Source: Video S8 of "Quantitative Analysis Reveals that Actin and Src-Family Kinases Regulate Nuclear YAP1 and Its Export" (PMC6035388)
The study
The authors follow the transcriptional regulator YAP1, tagged with EYFP, in normal mouse mammary fibroblasts (NF1) and carcinoma-associated fibroblasts (CAF1), using live imaging, photobleaching and mathematical modelling of its movement between nucleus and cytoplasm.

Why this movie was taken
It is a representative long time-lapse of untreated cells, used for automated tracking of single cells. The label reads NF1 EYFP-YAP1 WT, H2B-Turquoise: immortalised NF1 cells stably expressing wild-type EYFP-YAP1 and the nuclear (histone) marker H2B-Turquoise. Green appears to be EYFP-YAP1 and magenta the nuclear marker; the colours are inferred, not stated. Single panel. The printed clock runs from 0 to 835 min over 168 frames, about 5 min per frame; the paper's text speaks of 5-hour movies, so the analysed part may be shorter. Scale bar 50 µm.

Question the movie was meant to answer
In unperturbed normal fibroblasts, how do the nuclear and cytoplasmic EYFP-YAP1 signals, cell shape and cell position behave over time, and are they related?

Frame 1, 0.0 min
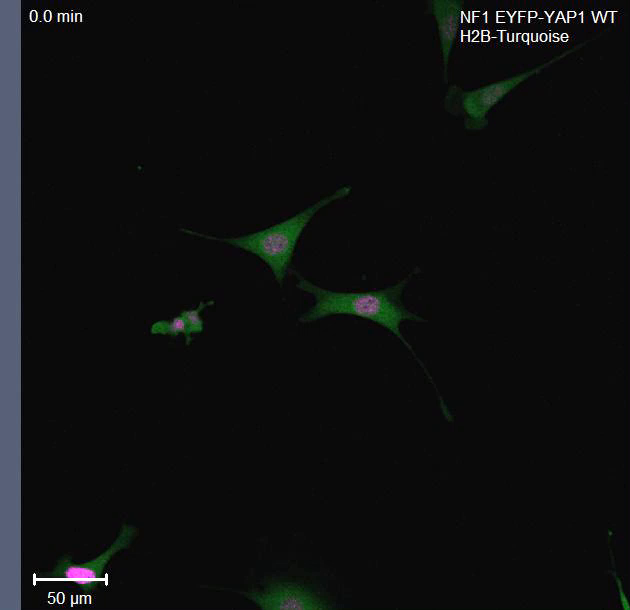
These are sparse, migratory mammary fibroblasts, in which YAP1 links cell shape and tension to gene expression. From other work, YAP1 shuttles continually between compartments: in the nucleus it co-activates transcription with TEAD factors, while LATS kinases phosphorylate it and favour its retention in the cytoplasm. Spreading and actomyosin tension generally favour nuclear YAP1, so the nuclear-to-cytoplasmic balance is a steady state between import, export and binding. With no drug added, the movie asks whether that balance drifts as individual cells crawl and change shape, with H2B-Turquoise marking each nucleus for tracking.

At the start, EYFP-YAP1 fills the cell bodies and extends into thin processes. In both central cells its nuclear level is about equal to that of the surrounding cytoplasm (ratio about 1.0), probably a slight overestimate because some H2B signal spills into the EYFP display. These two cells are anchored by several tapering arms, one drawn into a tail roughly 70 µm long, which suggests adhesion and traction in competing directions. They have little or no contact with neighbours. H2B brightness varies widely, probably through unequal reporter expression, although condensed chromatin could contribute in the brightest nucleus. A small, lobed body nearby with two compact H2B spots is probably two small, poorly spread cells, perhaps recent daughters; a dying cell is not excluded.

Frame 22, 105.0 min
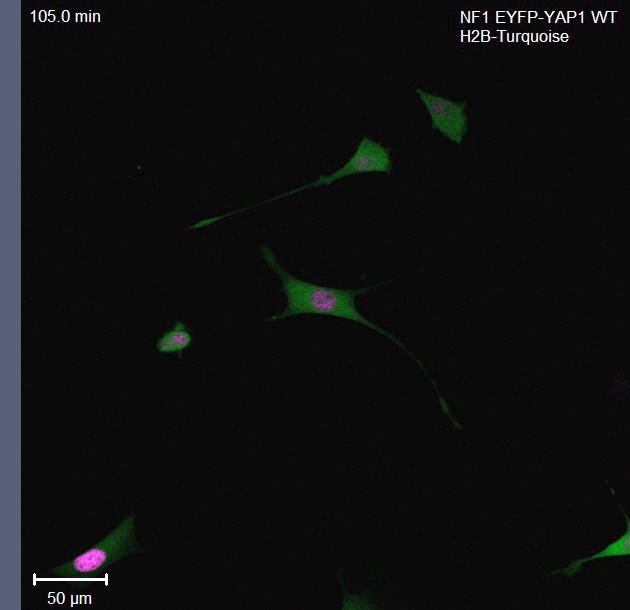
The upper central fibroblast resolves its tug-of-war and migrates. For about 35 minutes it stays held by three arms. By 50 min the arm nearest its neighbour has gone and the cell has become a spindle; the body then surges about 40 µm in 20 minutes before slowing and fanning into a broad front. Its rear tip barely moves, leaving a tail about 100 µm long. Actomyosin contraction probably pulls the body forward while rear adhesions lag. The lower central cell moves about 30 µm more gradually, also keeping its rear anchor.

Despite this remodelling, EYFP-YAP1 shows no nuclear surge. In the upper central cell its nuclear-to-perinuclear ratio lies near 0.8 for most of the surge and returns to about 1.0 as the front fans out; the spindle's brighter cytoplasm probably reflects a thicker, narrower body rather than new YAP1.

The small lobed body is made of two nucleated cells: they move apart by 50–55 min with at most a thin link between them, rejoin and briefly spread, so both are motile. The brightest nucleus remains oval and speckled, favouring high reporter expression over mitotic condensation.

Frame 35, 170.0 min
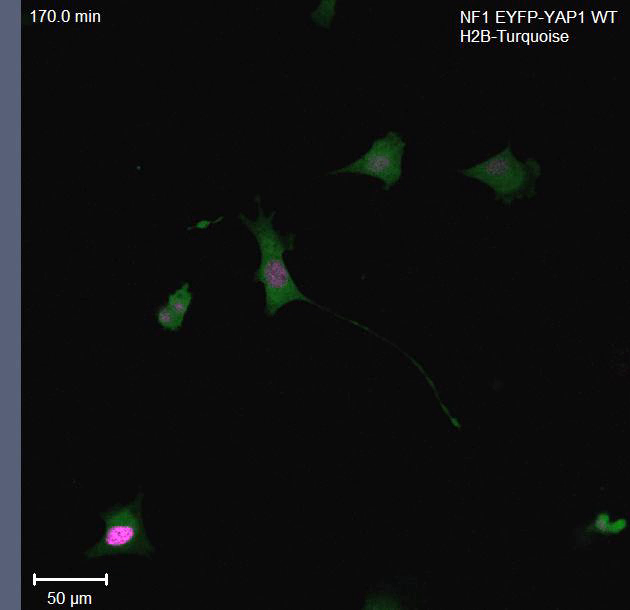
The upper central fibroblast completes its migration by leaving part of its tail behind. The tail thins and breaks by about 125 min, the cell's side recoils into the body, and by 140 min the stranded piece has shrunk to a bead that stays put. It carries EYFP-YAP1 but no visible H2B, so it is probably an anucleate fragment, torn off because rear adhesions outlasted the membrane. Its right-hand neighbour instead releases its rear around 150 min, then repolarises and fans out. The lower central cell drops its side arms, flows into its upper arm and spreads a new front, while its tail, stretched to roughly 140 µm, still holds.

The bright right-edge cell pulls in its long tail between 130 and 135 min and becomes a smooth ball about 16 µm wide, a stub of tail still attached. It stays round for about 25 minutes and is two-lobed by 170 min. Mitotic rounding and division are plausible, but I cannot see condensed chromosomes, so detachment remains possible.

The small pair keeps changing shape. In the upper central cell the EYFP-YAP1 ratio rises from about 1.0 to 1.2 after the tail breaks, but its nucleus does not brighten; the cytoplasm dims as the cell spreads, so thinning is a sufficient explanation.

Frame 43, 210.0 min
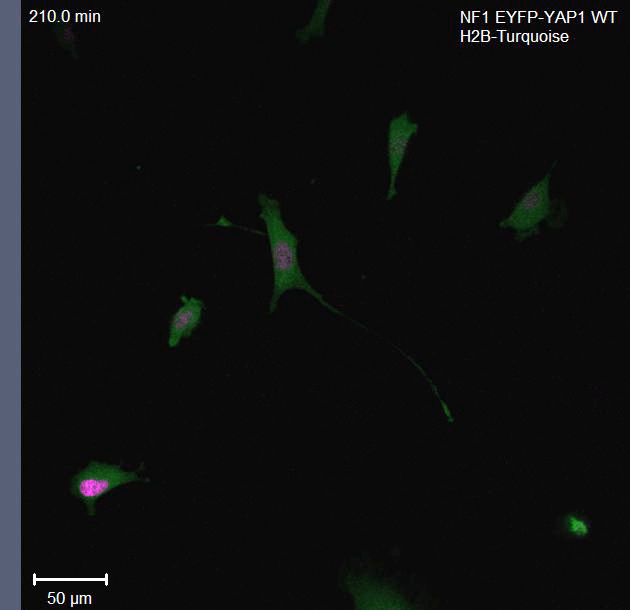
The fibroblasts keep crawling, and the bright-H2B cell now shows how strongly migration can deform a nucleus. This cell moves nearly 40 µm, mostly by 190 min. Its nucleus bends into a bean shape, stretches by 195 min as the tail is drawn in, and becomes a compact oval again by 210 min. Cytoskeletal forces probably bend it, and its recovery indicates an elastic, interphase nucleus.

The upper central fibroblast loses its rear arm within five minutes, between 190 and 195 min, and becomes a spindle roughly at right angles to it, so rear release and repolarisation again coincide. The lower central cell narrows while its long tail still holds. A thread now links it to the stranded fragment, which shifted about 13 µm toward it by 185 min, probably pulled.

The small pair often looks like one body with one or two H2B spots, probably because the two cells overlap; they came apart to a thin link earlier, so two cells fit better than one lobed nucleus. The right-edge cell blurs, probably lifting out of focus, and is compact again by 205 min, which leaves division open. EYFP-YAP1 still shows no clear nuclear shift, though strong H2B masks it in the bent nucleus.

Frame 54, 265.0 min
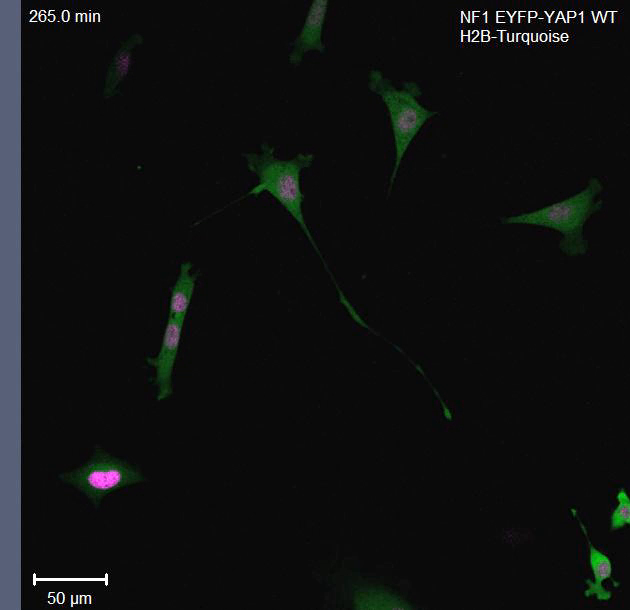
The lower central fibroblast switches from slow stretching to rapid advance. Its nucleus moves only about 13 µm by 240 min; the short rear spur then disappears within five minutes, and the nucleus travels roughly 30 µm more by 265 min behind a widening front. The rear tip still holds, so nucleus and tip are now about 190 µm apart, with a cytoplasmic swelling left along the tail. The neighbour's stranded fragment is drawn against this cell by 255 min, trailing a thread; adhesion or fusion could explain that.

The small pair now stretches into one column, from about 35 to 90 µm long, with two nuclei aligned in seemingly continuous cytoplasm and drifting from about 16 to 23 µm apart. Because the two bodies parted to a thin link at 50–55 min, still-joined sister cells fit better than a single binucleate cell, although the latter is not excluded.

The compact right-edge body blebs, shows two lobes with a clear nucleus in one by 225 min, and by 250–255 min has separated into two nucleated cells, probably daughters respreading after mitosis. Their brighter EYFP-YAP1 probably reflects thickness. Elsewhere, the nuclear-to-cytoplasmic balance shows no clear shift.

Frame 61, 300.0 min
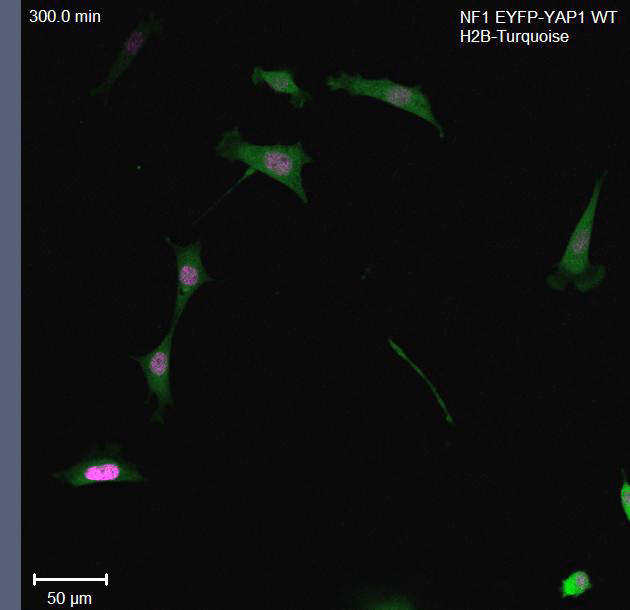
The lower central fibroblast finally loses its long tail: the stretch behind the body thins by 280 min and is severed by 285 min. The stranded piece recoils toward its anchored tip, from about 115 to 70 µm, then stays there. It keeps EYFP-YAP1 without visible H2B, so the cell has probably shed a second anucleate fragment because its rear adhesion outlasted the neck. Elsewhere rears release cleanly: the right-hand cell loses its side arm within five minutes and fans out at right angles, and the cell that came in from the top snaps into a compact body between 295 and 300 min.

The joined pair now pulls apart: its nuclei move from about 23 to 63 µm apart and each body protrudes on its own, joined by a thin bridge. Late cytokinesis drawn out by traction could explain this.

The bright right-edge cells remain compact, so their respreading is not yet confirmed. In the lower central cell the EYFP-YAP1 ratio rises from about 1.0 to 1.2 as it loses its tail and spreads, but only because the cytoplasm dims while the nucleus stays constant, as thinning would predict. The other releases bring no clear nuclear shift yet.

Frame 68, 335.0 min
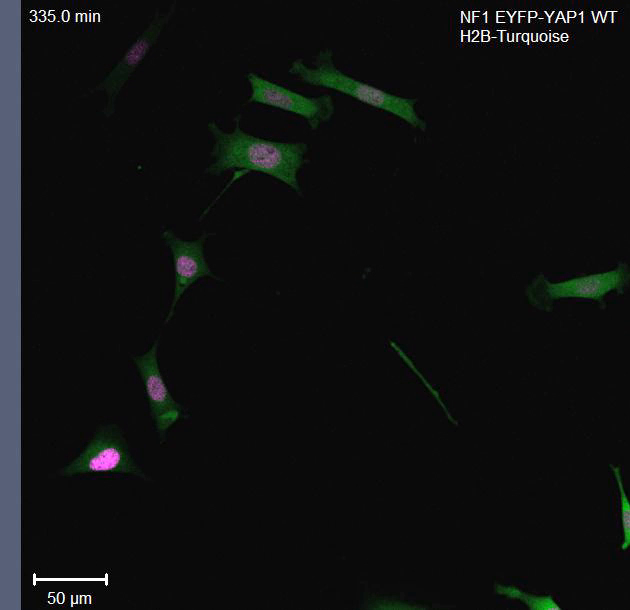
The joined pair is pulled further apart but does not yet separate. The bridge thins to a faint thread by 320 min and still spans the gap at 335 min, while the nuclei move from about 63 to 85 µm apart. The lower cell does most of the travelling, about 17 µm against 6 µm, so its traction probably draws out the link. The bright EYFP-YAP1 band at its leading end is probably a thick membrane ruffle.

The right-hand fibroblast again couples rear release to turning: rival front lobes spread sideways while the tail thins, then the tail retracts within five minutes and the cell lies across its former axis. Both bright cells near the right edge now elongate, supporting post-mitotic respreading.

The top cell, which collapsed at 295–300 min, respreads mainly between 310 and 320 min, and its nucleus turns visibly darker in EYFP-YAP1 than the cytoplasm. The nuclear-to-perinuclear ratio falls from about 1.25 at 300 min to 0.7 at 320–325 min and recovers to 0.8 by 335 min. The nuclear signal itself drops by about a quarter while H2B does not, so some YAP1 probably left the nucleus after tension was lost; changing thickness and focus also contribute.

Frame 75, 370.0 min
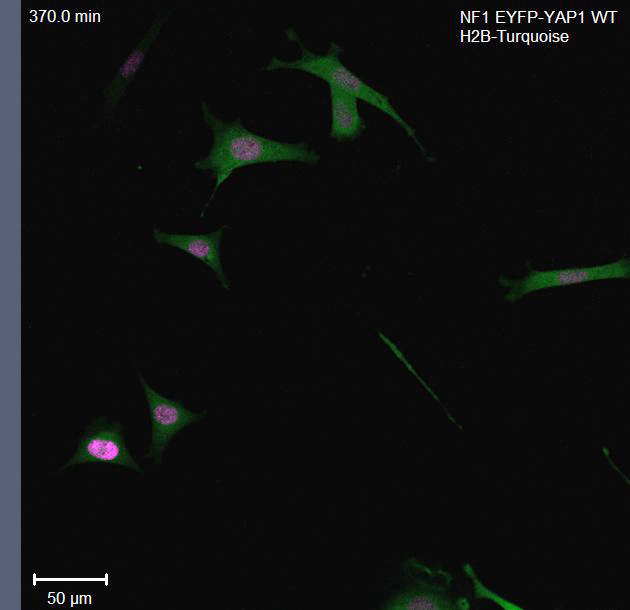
The linked pair now truly parts, and its recoil shows that the bridge was under tension. A thread still spans the gap at 350 min; it is gone by 355 min, both cells shorten toward their anchored sides, and the nuclei jump from about 86 to 116 µm apart by 360 min, each moving a similar distance. That favours opposing traction breaking the link, whatever its origin. From other work, dividing fibroblasts may part by mechanical rupture of their bridge as they migrate away from each other (PMC9730121). Both cells then become three-cornered.

The top cell, the one that collapsed at 295–300 min, meets the upper central fibroblast by about 350–360 min, loses its rear by 365 min and swings round, spreading a new front away from the contact by 370 min. Contact inhibition of locomotion could explain this, but its earlier collapse and turn happened without contact.

The second anucleate fragment lengthens from about 70 to 87 µm, so it probably retains some protrusive activity without a nucleus. In the top cell the EYFP-YAP1 ratio climbs back to about 0.9 by 360 min, so the nuclear loss after its collapse was transient. The other cells show no clear nuclear shift through recoil or contact.

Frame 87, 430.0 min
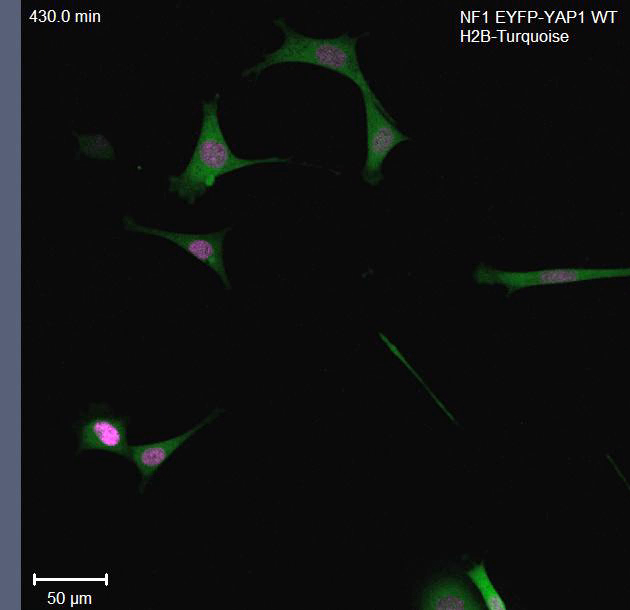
The top cell breaks contact with the upper central fibroblast, then returns to it, so contact does not stably repel it and my contact-inhibition reading weakens. By 380 min it has pulled into a separate compact body; by 400 min its nucleus has moved about 30 µm and it is respreading along the upper central fibroblast's tail. Its EYFP-YAP1 brightens while compact and dims again on spreading, as expected from changing thickness. Its nuclear-to-perinuclear ratio is again low, about 0.8 at 400 min, and reaches 1.1 by 430 min once it has spread.

The lower central fibroblast repolarises gradually: one arm thins to a thread while a ruffling front spreads on the other side, mainly from 400 to 420 min, around a bright knob that is probably its neighbour's captured fragment. The faint upper-left cell instead collapses from about 90 to 30 µm long between 420 and 430 min, its nucleus jumping about 40 µm, probably by sudden adhesion release and contractile recoil.

The partner of the bright-H2B cell crawls into contact with it by 430 min. The other cells show no clear nuclear EYFP-YAP1 shift.

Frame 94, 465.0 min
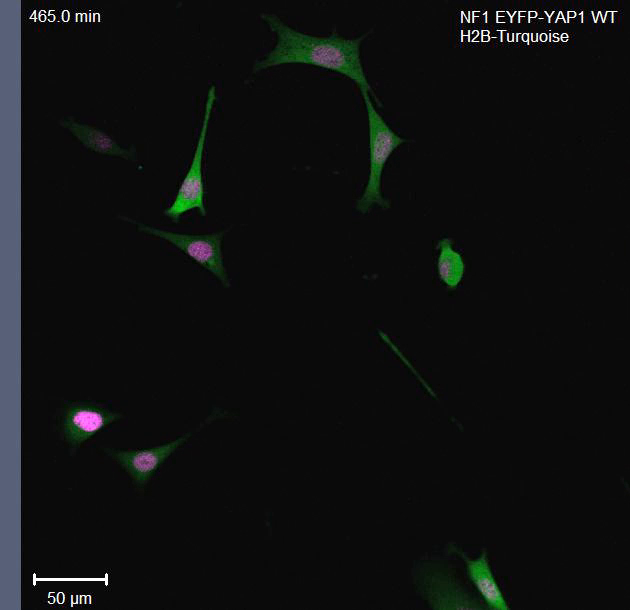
The long fibroblast at the right edge contracts and stays compact instead of promptly respreading. It fans out its front until 440 min. By 450 min its rear has let go and the cell has shrunk from over 100 µm to about 30 µm, its nucleus carried roughly 40 µm toward the front, which suggests sudden adhesion release under actomyosin tension. A protrusion seen at 455 min is withdrawn within five minutes. EYFP-YAP1 brightens only in the cytoplasm: the nuclear-to-perinuclear ratio, about 0.9 before release and 1.1 at 450 min, falls to 0.6 by 465 min, leaving the nucleus as a dark oval. Thickness can brighten the cytoplasm, but over these 15 minutes the nuclear EYFP-YAP1 slips while H2B brightens, so net loss of nuclear YAP1 on rounding is likely. In epithelial cells YAP localisation also shifts within 30–60 min and responds to actomyosin changes (PMC7486942).

The lower central fibroblast completes its turn: its thread-like arm disappears between 450 and 455 min, leaving specks behind, and the body narrows into a spindle as its nucleus advances nearly 30 µm.

The bright-H2B cell and its partner part again by 450 min, so their contact was transient. The second anucleate fragment shortens from about 80 to 60 µm, its far end fading.

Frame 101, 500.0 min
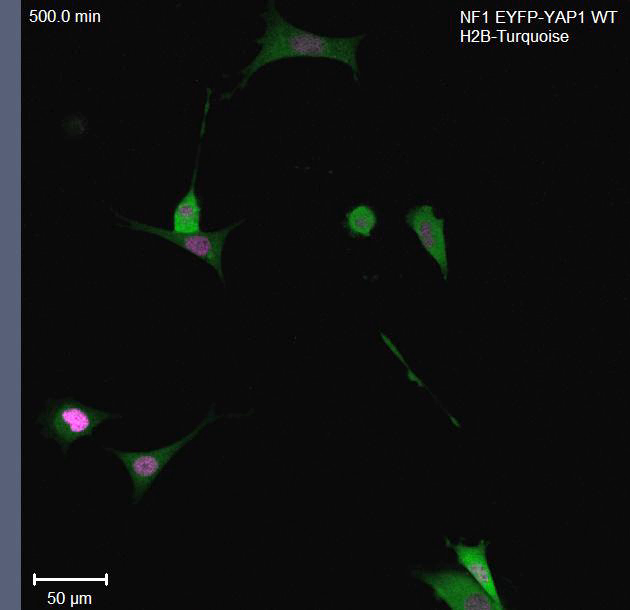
The former top cell loses its hold on the upper central fibroblast and pulls itself into a ball, probably by contracting as its adhesions let go. The link thins by 475 min and is gone by 480 min; the cell then swings round and shrinks from nearly 90 to about 20 µm by 500 min. I see no condensed H2B, so mitotic rounding is possible but unsupported. The faint upper-left cell, respread since its last collapse, snaps into a faint disc between 475 and 480 min, perhaps rounding up or lifting out of focus.

The compact right-edge cell now respreads into a wedge about 50 µm long. Its nucleus stays dark in EYFP-YAP1, with a nuclear-to-perinuclear ratio still near 0.6 at 500 min although its outline has grown by more than half. The depletion therefore outlasts the compact shape, which thickness alone would not predict. Nuclear balance elsewhere shows no clear shift.

The lower central fibroblast, now a bright spindle, reaches its triangular neighbour by about 490 min while its anchored tail thins and beads. The second anucleate fragment spans about 80 µm again and swells midway, so its earlier shortening was probably thinning or reversible.

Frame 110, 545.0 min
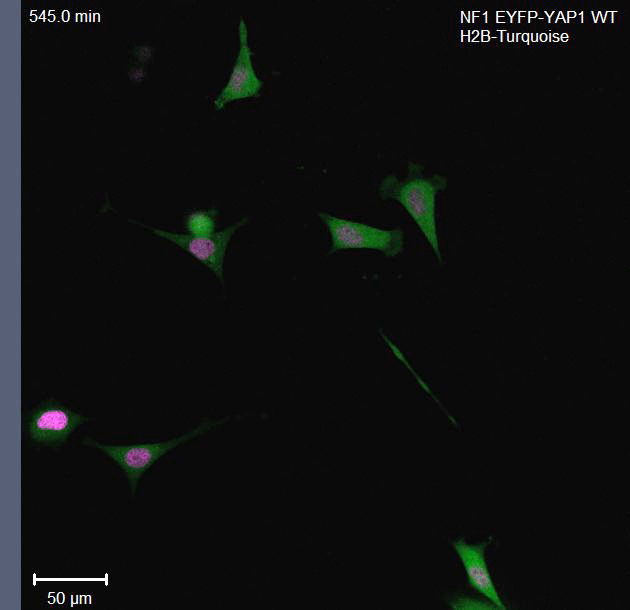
The faint upper-left cell probably divides: about 25–30 minutes after it rounded its H2B gathers into one compact body, and by 515 min this has become two, which stay roughly 15 µm apart. This revises my earlier collapse-only reading, although the cell is out of focus and drifts, so it is probably loosely attached.

The bright spindle next to its triangular neighbour also rounds up. Its tail thins and is lost by about 520 min, leaving a ball under 20 µm wide without a clear nuclear outline. Mitotic entry could explain this, but so could detachment and defocus; I see no condensed chromosomes.

The balled cell beside the right-hand wedge instead respreads into a polarised cell nearly 60 µm long with one nucleus, making mitotic rounding unlikely there. Its nucleus dims in EYFP-YAP1 after the collapse, to a ratio near 0.7 at 505–525 min, and recovers to about 0.9 by 545 min. The wedge recovers more slowly, from 0.6 to about 0.75. Both therefore rebuild nuclear YAP1 as they spread, though thinning contributes.

The upper central fibroblast, now topmost, turns, extending a new front before its side arm retracts, and its nucleus advances about 50 µm. The bright-H2B nucleus again creases and recovers.

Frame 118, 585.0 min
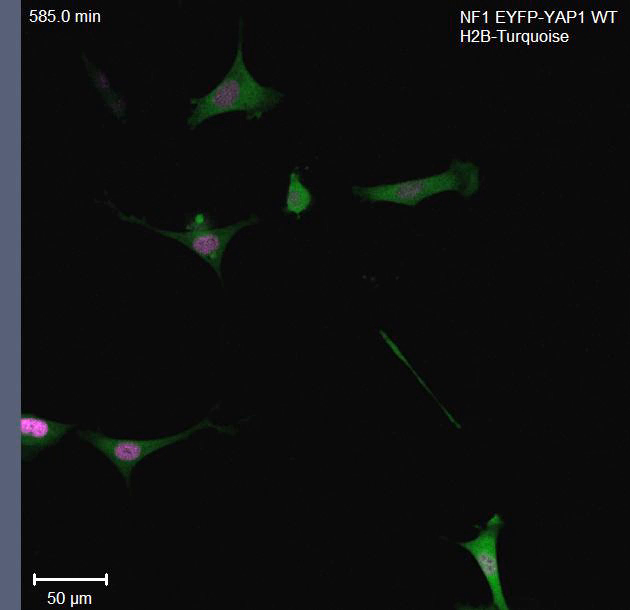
The two fibroblasts near the centre release tension almost together, but in different ways. The wedge-shaped cell stretches into a spindle about 85 µm long by 570 min, its front next to its neighbour's tail, then by 580 min recoils backward into a body about 20 µm wide at its former rear tip. Its nucleus is dragged back roughly 45 µm, so here the front, not the rear, probably lost its grip. Over the same 10 minutes the neighbour, already spreading rival fronts, loses its tail and lies across its old axis. Contact may have triggered both events.

The ball beside the triangular cell buds at 570 min, and by 580 min its body has faded to a haze, leaving a sharp bead and granules. A whole body blurring in this way suggests a rounded, loosely attached cell lifting out of the focal plane, which mitotic entry would allow; death with fragmentation is also possible.

The upper-left pair respreads as a faint body about 50 µm long with two H2B bodies, supporting division but not completed separation. EYFP-YAP1 brightens in the recoiled cell, as thickening would predict, without a clear nuclear shift yet.

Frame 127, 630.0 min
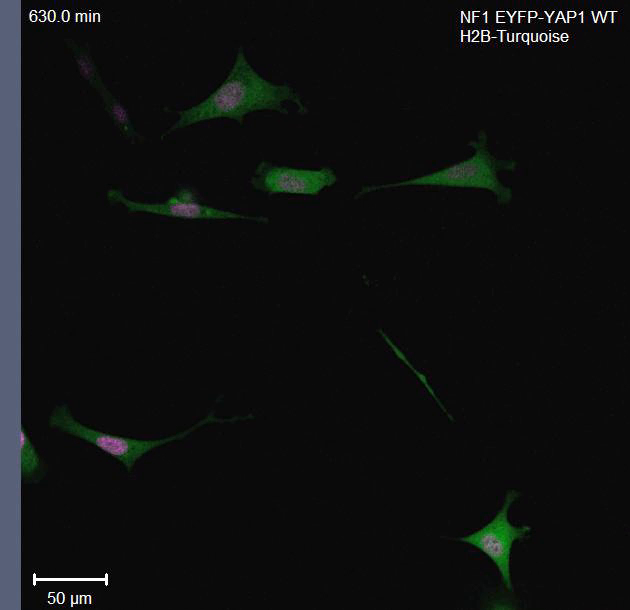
Two fibroblasts recover from imbalanced traction. The recoiled cell first lengthens and turns, then by 615–630 min respreads across its old axis to about 58 µm, with ruffles at both ends, so its adhesion machinery was intact and its polarity is unsettled. After the recoil its nucleus darkens in EYFP-YAP1: the nuclear-to-perinuclear ratio, about 0.95 before and 1.2 at 580 min, drops to 0.7 by 605–615 min and regains 0.9 by 630 min as it spreads. The nuclear signal falls by about a third while H2B holds, which suggests transient export as well as changing thickness.

The triangular cell loses its lower arm between 590 and 600 min and becomes a spindle, its nucleus carried over 20 µm toward the opposite side, probably by unopposed tension. A bead and, at 600–615 min, a blurred round body ride along beside it, so the rounded cell is probably still present above the focal plane.

The upper-left H2B bodies move steadily from about 19 to 40 µm apart, with the cytoplasm between them narrowing, which strengthens division with daughters crawling apart. The bright-H2B cell withdraws out of view within five minutes; its partner then widens a front toward the vacated ground.

The neighbour stretches forward against a held tail, with no clear nuclear EYFP-YAP1 shift.

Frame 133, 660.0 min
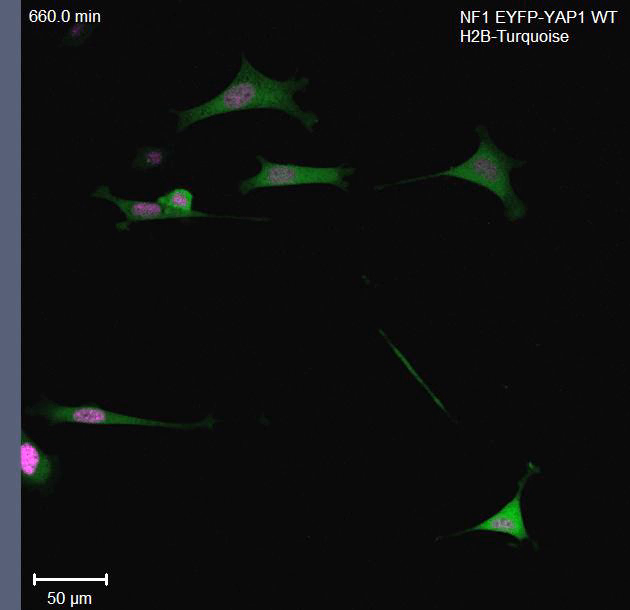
The upper-left daughters probably sever their last link under tension. Their H2B bodies drift from about 40 to 57 µm apart while joined by thinning cytoplasm, then jump to roughly 100 µm between 655 and 660 min. Both recoil into compact bodies, so opposing traction probably broke the bridge, as in the earlier pair.

The rounded cell comes back into focus beside the spindle: from 640 min a distinct H2B nucleus appears within a lobed body, which becomes a smoother, angular cell about 20 µm wide by 660 min. Temporary rounding followed by re-attachment fits, though a surviving daughter is possible. Its EYFP-YAP1 is bright mainly around the nucleus, so thickness is a sufficient explanation.

The lower-left fibroblast loses its side corner between 650 and 655 min and straightens as its nucleus advances. The lower-right cell's thin downward process breaks in the same five minutes and the body compacts. Here the EYFP-YAP1 balance does move: the cytoplasm brightens by about half while the nucleus gains little, and the nuclear-to-perinuclear ratio falls from about 1.1 at 645 min to 0.8 at 660 min. Thickness contributes, but this is the pattern that followed the earlier collapses. I see no clear nuclear shift in the other cells.

